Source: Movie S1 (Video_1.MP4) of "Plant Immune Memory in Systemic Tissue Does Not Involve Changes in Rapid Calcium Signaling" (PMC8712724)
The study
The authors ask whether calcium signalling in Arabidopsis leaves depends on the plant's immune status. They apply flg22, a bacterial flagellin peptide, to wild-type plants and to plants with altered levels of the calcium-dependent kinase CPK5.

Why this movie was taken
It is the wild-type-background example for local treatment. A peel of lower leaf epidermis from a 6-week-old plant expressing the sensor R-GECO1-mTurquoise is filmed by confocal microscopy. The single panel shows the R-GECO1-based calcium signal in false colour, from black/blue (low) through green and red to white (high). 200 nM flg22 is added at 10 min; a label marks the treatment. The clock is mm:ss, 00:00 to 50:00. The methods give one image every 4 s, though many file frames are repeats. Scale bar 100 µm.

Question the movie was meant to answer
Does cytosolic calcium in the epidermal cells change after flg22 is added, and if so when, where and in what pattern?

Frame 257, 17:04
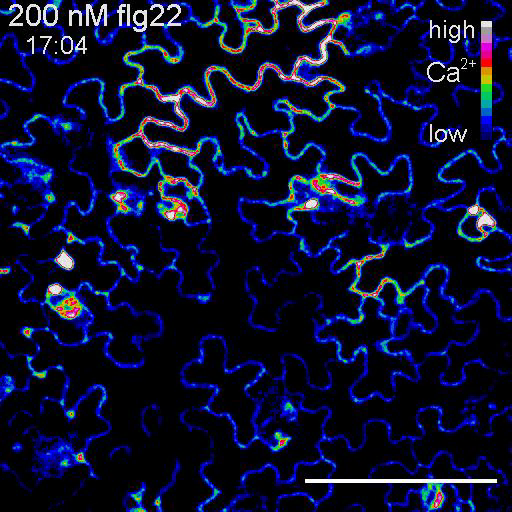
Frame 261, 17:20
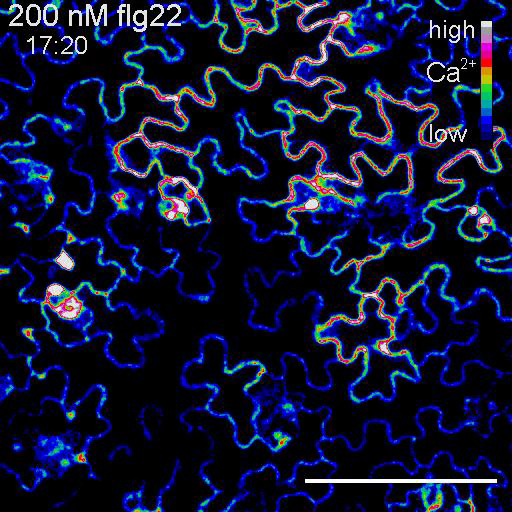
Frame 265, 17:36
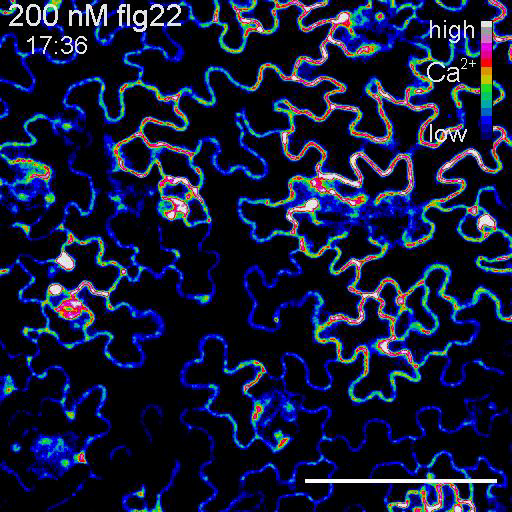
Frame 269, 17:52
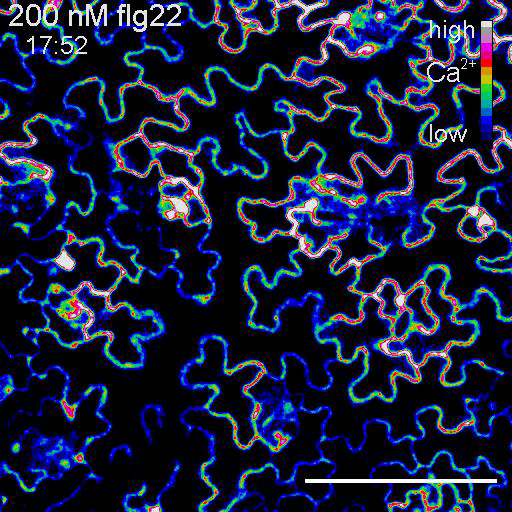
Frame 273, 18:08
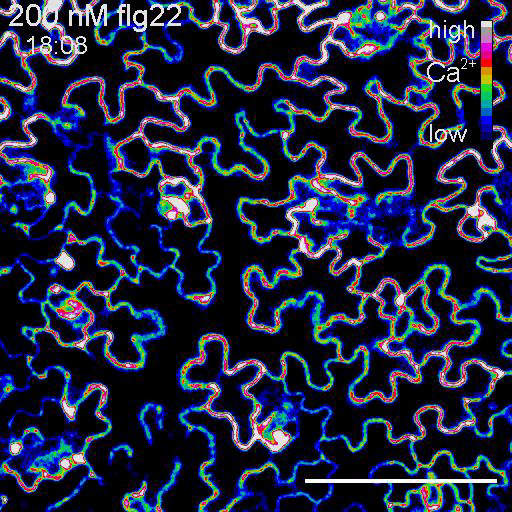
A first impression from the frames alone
Slow handover at stomatal boundaries but fast handover between pavement cells, as expected if stomatal cells are symplastically isolated. Seen: several complexes rise about 35 to 70 s before adjoining pavement borders, one complex rises in one small cell before its partner, and the small stomatal cells right of centre rise only by 18:40, after the pavement around them. Pavement cells recruit one another within about 16 s. Known: mature guard cells largely lack functional plasmodesmata to their neighbours, whereas pavement cells are connected. Inference: the stomatal boundary may delay spread in both directions, so stomatal leads and lags would share one cause: an apoplastic route there and a partly symplastic one between pavement cells. The notes treated early and late stomata as conflicting; this could reconcile them.

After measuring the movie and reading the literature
Leaf-pore cells flare early; boundary delay is unproven
After a bacterial peptide is added to leaf skin, some small cells at or near the breathing pores show a calcium rise before the cells around them, but the timings do not show that a sealed pore-cell boundary causes the delay, because an ordinary cell can also flare alone for over a minute.

The boundary explanation needs three things: stomatal borders must be slow, pavement borders fast, and the cells must be guard cells. The first two come out mixed or against, and the third cannot be tested here, because no stomatal marker or plasmodesmal treatment is present.

What is seen is a patchy start. In this peel of Arabidopsis leaf epidermis, a few small cells brighten before the jigsaw-shaped pavement cells. At the left complex one cell rises at 15:47, its other half at 16:58 and the surrounding borders from 17:23. Yet a uniform measure narrows the picture: only 3 of 6 timed complexes lead their first neighbouring edge by more than 16 s, and 0 of 7 in Movie 2. Complexes are still earlier than random positions in both movies, although they were not chosen blind and one of the four matched tests is borderline. One oval complex does the opposite: its borders light by 17:34, its inside peaks at 18:40-18:48. That is 1 of 6.

Pavement hand-over is usually short, with medians of 9.6 and 8.2 s, and neighbours agree far better than shuffled onsets. But 14 of 51 pavement junctions exceed 16 s, and plain pavement steps of 36 and 41 s occur. Junctions near small complexes have similar medians, 7.2 and 10.4 s, though 7 of 16 in the main movie exceed 16 s and border types are mixed. One pavement cell flares at 15:27 while its neighbours stay quiet until at least 17:01. So failing to recruit a neighbour is not special to stomata, although this is one cell and it fired before the general wave.

Some early cells show no pore or resemble young lineage pairs. The simplest reading is that cells differ in how soon they answer flg22, some small stomatal-complex cells being among the first, with spread joining in later. Receptor density at guard cells fits this, and the same paper already proposes that missing plasmodesmata isolate them. Mature guard cells usually lack working plasmodesmata, but wound calcium waves persist when plasmodesmata are closed. Cause and route remain untested.

The source paper reports local waves and neighbour propagation, but plots whole-image and square-region traces only. Figure S3 shows replicate peels differing by many minutes in onset. What is left as new is modest: the cell-by-cell order in two peels, with Movie 3 unable to resolve cells.

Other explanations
1. Symplastic isolation of mature guard cells slows transfer both ways (about 20%). For: mature guard cells usually lack functional plasmodesmata (PMC9917297); 71 s between the two halves of A; late D; 7 of 16 near-complex junctions over 16 s against 14 of 51. Against: first-neighbour delays at 7 of 7 complexes in Movie 2 are within 16 s on the leading side; median junction delay near complexes is no longer; pavement junctions of 36 and 41 s; a 94-128 s pavement failure; wound waves unchanged by inducible plasmodesmal closure (PMC9586480). Test needed: identified borders under plasmodesmal closure; not possible here.

2. Some early cells are stomatal-lineage precursors or other small cells, not guard cells (not exclusive; about 50% for at least one). No pore is visible in B or C and b resembles a ring cell beside a lens-shaped cell.

3. Brightness and saturation make thick small cells appear early (about 10% as main cause). Normalised thresholds reduce but do not remove this.

4. Uneven flg22 arrival (about 15% contribution). Movie 2 onset runs from lower right to left; it does not explain cell-scale order.

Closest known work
Nearest, PMC11864193 (opened by keyword): FLS2 dense at guard cells, stomata proposed as principal flg22 recognition sites, and missing plasmodesmata said to limit electrical traffic from guard cells while pavement cells are well connected. Same idea. What is left as new is only the cell-by-cell calcium order in two peels: some small complexes early, one stomatal pair late.
PMC9917297 (opened by keyword): mature guard cells usually lack functional plasmodesmata, with exceptions; no calcium timing.
PMC9586480 (opened by keyword): wound calcium waves do not need plasmodesmata; different stimulus.
PMC8712724 (source, opened by keyword): local waves; no cell-type timing.
PMC8358407, PMC12241493, PMC13172538: seen only in search results. Thor and Peiter 2014 on flg22 oscillations in guard cells: cited in PMC11864193, not opened.

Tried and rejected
Watershed cell segmentation leaked, so border segments and three-way junctions were used. Pavement ROIs falling on empty vacuole (C_pavL, C_pavR, c_pavTop, b_pavR) were not used. B oscillates before the wave, so its ROI lead is not counted. The ring comparison of a check lacked a control and mixed border types; a check adds random positions but still mixes border types. My first draft said small cells 'often' fire first; the counts in a check narrow this to some. A check output was cut at the end of the pre-wave list, so no total of isolated pavement flares is given. Movie 3 lacks cellular resolution.

